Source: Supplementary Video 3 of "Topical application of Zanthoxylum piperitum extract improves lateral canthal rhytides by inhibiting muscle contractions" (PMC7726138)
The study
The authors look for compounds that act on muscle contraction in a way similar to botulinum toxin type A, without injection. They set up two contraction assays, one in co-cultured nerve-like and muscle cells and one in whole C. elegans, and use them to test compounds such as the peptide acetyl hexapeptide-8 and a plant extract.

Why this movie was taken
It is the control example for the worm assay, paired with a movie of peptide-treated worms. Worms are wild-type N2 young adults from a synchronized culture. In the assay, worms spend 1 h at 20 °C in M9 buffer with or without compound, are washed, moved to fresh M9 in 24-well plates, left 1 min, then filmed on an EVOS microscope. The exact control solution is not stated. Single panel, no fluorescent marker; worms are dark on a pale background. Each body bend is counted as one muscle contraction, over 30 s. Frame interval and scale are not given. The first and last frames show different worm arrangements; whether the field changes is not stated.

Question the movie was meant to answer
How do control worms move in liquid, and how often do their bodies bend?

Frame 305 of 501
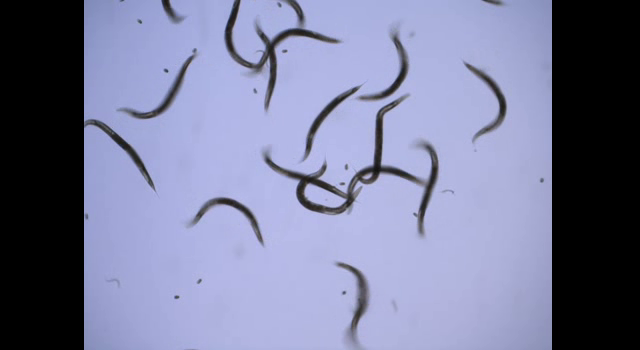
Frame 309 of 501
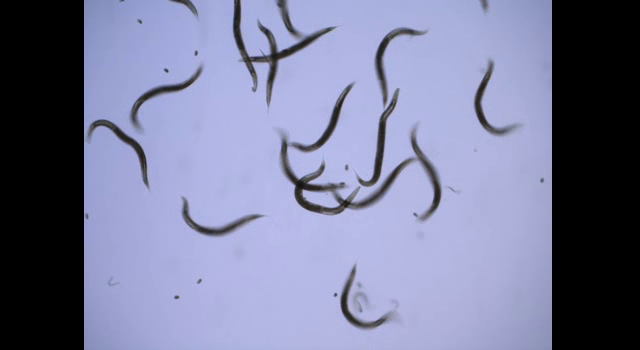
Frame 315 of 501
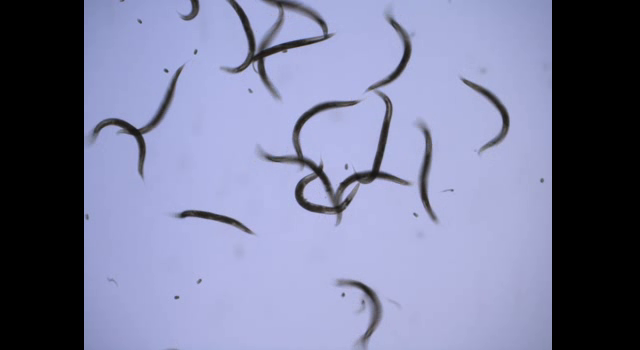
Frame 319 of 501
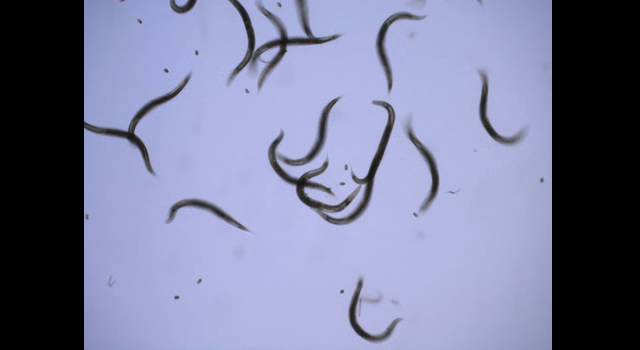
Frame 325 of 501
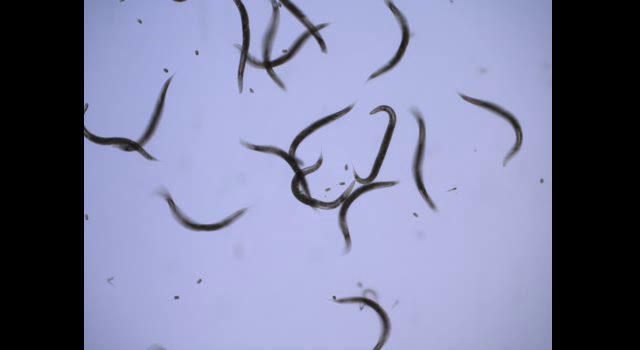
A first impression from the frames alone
Head rhythm uncoupled from the body: slow alternating head bends on a locked trunk. Seen: the probable head changes side about five times (right by 301, left 315-339, right 355-401, left about 443-458, right 472-479, left 486-501), while the midbody stays straight and the tail hook persists. Neighbours take about five frames per reversal; this head takes about 10-70. Established: head and body motor circuits are partly separable, and quiescent worms can hold bent postures. Inference: the head oscillator runs slowly without recruiting body oscillators, as in a partial quiet state, or relay past the neck is blocked by injury. A bend counter would score this animal as either active or paralysed, depending on where it looked.

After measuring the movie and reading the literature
One worm sways head, trunk stays straight
In a film of untreated worms, one animal on the well floor kept its trunk straight and its tail hooked while its head and neck swung slowly from side to side, about 4 to 14 times more slowly than its swimming neighbours bend.

The tests that would settle the cause, namely touch, recovery and neural or muscle imaging, cannot be done on this file. What follows is one animal, in one film.

Most control worms swim: 15 tracked segments (not 15 distinct worms) bend 112-160 degrees at midbody and reverse every 4.8-6.2 frames. One worm, in sharp focus beside eggs on the well floor, behaves differently from the time it enters view to the last frame. Its pharynx end moves and its whip-like tail stays hooked.

I fitted its midline in 198 of 217 frames, with hand-set head positions at crossings. Head bend ranges from +194 to -150 degrees and changes side at about frames 310, 344, 415, 463 and 482; frames 425-443 are obscured. Midbody bend has an SD of 2.4 degrees. Skeletons made without any hand input agree (75 frames: midbody SD 3.0, head SD 108), a still neighbour gives 2.5-4, and the same fit recovers large bending in three swimmers (24-39 degrees); a fourth control fit failed at a crossing. The observation is real.

Each new bend starts near the nose, runs to the neck and ends about 30% of the way along the body. The straight trunk rocks opposite to the head (r = -0.88), so it is locked in shape, not in orientation. The tail hook varies somewhat, and I cannot exclude small tail movement.

A resting bout is the likeliest state, at about 50%. Adults in M9 alternate swimming with quiescence, scored by body bends 'irrespective of movement of the nose/head'; another group uses a 'body immobile but head mobile' class; resting swimmers are sharply bent. Two other slow worms share the field, but neither matches: one swings its head once, the other bends its trunk. So the pattern is 1 of 3 slow worms, and it is absent from the treated film.

Against rest: rest bouts usually begin after about 90 min of swimming, and overlapping neighbours did not restart swimming. Damage is a real rival, since strong head-body uncoupling slows head undulation. Adhesion and a crawl-like gait remain possible. A separate head oscillator is untested.

The paper plots only population inhibition of body bends; S2 and S3 concern skin. New here is only the measured head wave and where it ends, in one worm. The practical point is modest: this control film includes slow, non-swimming animals, so a body-bend count needs a rule for them.

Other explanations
1) Damage or relay failure behind the neck, about 22%. For: sharp boundary near 0.7, no body bend in the fitted frames, no restart after overlaps; strong uncoupling gives slow head undulation. Against: in that work tails often keep oscillating, here no tail oscillation; no visible lesion. 2) Stuck to the plastic near the tail, about 15%. For: tail region shifts little while the trunk pivots. Against: trunk rocks about 54 deg, so not glued along its length; a stuck swimmer should still bend fast. 3) Slow crawl-like gait on the floor, about 12%. For: fastest head cycle (about 38 frames) is about 4 swim cycles, near the known crawl/swim ratio; the top worm bends slowly along its body. Against: no midbody wave here. 4) Tracking error or tail taken for head, under 1%: two methods agree and positive controls work.

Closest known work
Nearest: PMC2834598 (passages read): N2 adults in M9 alternate swimming and quiescence, scored whatever the nose/head does. Same state and medium; no head kinematics in the passages read. PMC7252393 (passages read): 'body immobile but head mobile' class in stress-induced sleep; RIS mutants lose head but not body quiescence; on agar. PMC5780042 (passages read): decoupled head and body undulation, very slow head undulation after strong uncoupling; by intervention, tail often active. PMC7478975 (passages read): resting swimmers sharply bent. PMC4099128 (passages read): single bend in an otherwise straight body in lethargus larvae. PMC5385602 (passages read): about 90 min of swimming before rest bouts. Ghosh and Emmons 2008 was not opened. What is left as new: a curvature kymograph from one untreated adult showing the head wave slow, travelling, and ending near 30% of body length.

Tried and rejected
Moving end is the tail: rejected. Low-amplitude midbody wave: none above the level of a still worm, by two methods. Tracking without head anchors failed at crossings; anchored version curled up after about 425, late part refitted from 493. Tail hook opening after 430 in a check: mostly the same fit artefact, not seen after 444; 425-443 not measured, and by eye the hook looks smaller at 430. Fourth swimmer control fit failed. Same behaviour in the treated movie: not found. My earlier weight for rest (60%) is lowered because only 1 of 3 slow worms shows the pattern.

